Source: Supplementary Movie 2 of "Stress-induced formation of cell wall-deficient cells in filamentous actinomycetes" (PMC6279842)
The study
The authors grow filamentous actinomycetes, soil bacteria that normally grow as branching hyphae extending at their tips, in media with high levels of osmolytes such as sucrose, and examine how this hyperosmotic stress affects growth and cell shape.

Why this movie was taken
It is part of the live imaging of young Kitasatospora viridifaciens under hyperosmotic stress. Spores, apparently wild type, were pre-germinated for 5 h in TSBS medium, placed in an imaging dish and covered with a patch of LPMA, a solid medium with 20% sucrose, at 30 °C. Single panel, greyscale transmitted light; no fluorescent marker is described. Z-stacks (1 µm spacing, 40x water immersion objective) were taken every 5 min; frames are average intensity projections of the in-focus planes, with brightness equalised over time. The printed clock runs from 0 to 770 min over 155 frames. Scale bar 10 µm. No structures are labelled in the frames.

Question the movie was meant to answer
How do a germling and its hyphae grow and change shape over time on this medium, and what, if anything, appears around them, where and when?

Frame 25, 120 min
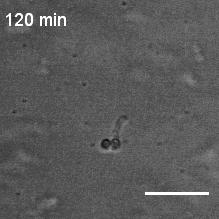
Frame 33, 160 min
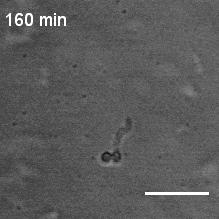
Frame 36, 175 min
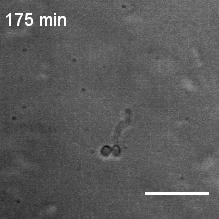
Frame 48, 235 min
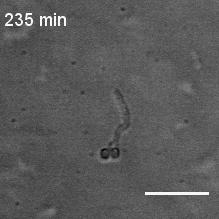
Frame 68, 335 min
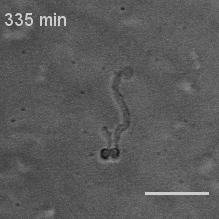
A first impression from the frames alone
A steadily growing tip stops and carries a rounded body one frame later. Seen: the tube is blunt, about 1 µm wide and still extending up to 260 min. By 265 min a pale body about 2 µm across abuts the apex, and the tube never lengthens again. Known: wall insertion at actinomycete tips runs at a few µm per hour, far too slowly for this, and S-cells are described as coming from arrested tips. Inference: the apical wall opened and membrane-bound cytoplasm escaped, cushioned by sucrose. The transition takes 5 min or less, so arrest and extrusion may be one event, or extrusion may cause the arrest. The present sampling cannot order them.

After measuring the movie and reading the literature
Hyphal tip stops and extrudes within five minutes
In strong sugar medium, one measured bacterial filament tip that was still growing carried a round body five minutes later and stopped, so no halt longer than about one frame came before the release, whereas in the one other movie checked the tip halted up to 25 minutes earlier.

When Kitasatospora viridifaciens germlings grow in strong sucrose, their tips shed round wall-deficient S-cells. The source paper says this follows the arrest of tip growth. The finding is the first such event in its Supplementary Movie 2.

What could not be tested comes first. No wall, membrane or DivIVA marker exists here, and frames are 5 min apart. That the wall opened, that the body is cytoplasm, and whether opening or arrest came first are inferred or open.

The event is real. The first hypha lengthens up to frame 53 (260 min), accelerating from 3.5 to about 7.4 µm/h. In frame 54 a body about 1.7 µm wide sits beside the apex, and the tube stays near 12.1 µm. The intensity step there is -8.5, against a spread of 0.95 in 334 empty places. Brightness, alignment and neighbours give no sign of an artefact. The body stayed about 275 min and left a blunt tube end, which argues against a walled bulb.

The interpretation is partly supported. The surface needed is several times what the tip adds in five minutes, but swelling is not excluded. The last growth step, 0.31 µm, was short, so arrest just before extrusion remains possible. The hypha did not visibly thin.

How general is it? One tip in this movie has a working trace, and it shows no arrest longer than about one frame. By eye, two more tips agree: the second germ tube, whose body began small and then enlarged, and the left branch, where a particle lay just ahead and three traces failed. Supplementary Movie 1 goes the other way: its tip stops at frame 81, and two bodies become clear at frame 86, 25 min later. A contrast jump at frames 82-83 makes the timing of a third body uncertain, and one body lies about 5 µm behind the tip. So the count is one measured tip for, one against.

The paper couples arrest and extrusion, plots no tip positions in the figures opened, and takes its timing from Movie 1. A review repeats extrusion after arrest and cites the same coupling in Streptomyces venezuelae. That primary paper was unavailable and may contain this timing.

Verdict: a well-seen, ordinary S-cell extrusion with one modest qualification. In Movie 2's leading hypha, any arrest before release lasted at most about one frame. Cause and order are untested. Imaging every few seconds with wall and DivIVA markers would decide them.

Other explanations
1. Arrest first, then extrusion, both within about one interval (the paper's order, compressed): about 40%. For: last step 0.31 µm; Movie 1 shows this order with a lag. Against: a pause of Movie 1's length is excluded at the measured tip. Order within 5 min cannot be seen.
2. A bulb of softened but still walled apex: about 8%. For: no wall label. Against: body lies to one side of an intact-looking blunt end and later leaves without changing it.
3. Body or debris drifting into focus: about 3%. Against: sudden step, neighbours unchanged, apex contact for 275 min, similar bodies at two other tips. No z-stack was supplied.
4. Splice, drift or display artefact: under 1%.
5. Contact triggers extrusion: no particle seen ahead of the leading tip. For the left branch it is a real confound: a particle seen long before lay just ahead and the body formed around it.

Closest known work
Nearest opened: PMC6279842, the source paper. Same organism, movie and phenomenon; it states extrusion after arrest, drawn from Movie 1. Left as new: one measured tip in its own Movie 2 where any preceding arrest is at most about one frame.
PMC10117811 (opened): review; S-cells form after apical growth arrest; S. venezuelae tips release vesicles upon growth arrest even unstressed (Fröjd & Flärdh 2019, Microbiology 165:1295); DivIVA persists at arrested main tips after osmotic upshift.
Fröjd & Flärdh 2019: not found in PMC, unread, and may already report such timing.
PMC12402492 (passages opened): S. coelicolor in sucrose, lateral evaginations, imaging from 48 h every 13 min, so no onset at tips.
PMC9981463 (abstract opening only): Listeria extruded by turgor through an endolysin-opened wall.
PMC4476819 (abstract opening only): nanometre-scale vesicles at S. lividans tips.

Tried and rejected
First-gap tip finder gave meaningless positions; replaced by a furthest-run finder. Left-branch tracing failed three times: locked on a particle, on the hypha, and dropped out, so it is judged from kymograph and images. Body areas after frame 62 merged with the hypha and were rejected. Hyphal thinning as a sign of cytoplasm loss: none.
Movie 1 lag: the hypha's contrast jumps at frames 82-83 (5th percentile -19 to -27, spore unchanged), so the weak signal at b in 83-85 may be the brighter halo, and frames 81-82 could hide faint bodies. Sites a and c stay low in 83-85 at the new contrast and rise at 86 (steps 7.7 and 7.1; 431 empty discs, SD 1.5, max 4.3), so a lag of 25 min holds for them; the lag for b is uncertain. Site c is about 5 µm behind the tip, against a purely apical exit there.
Drift, brightness and focus artefacts rejected for frame 54. Two script failures had no bearing.

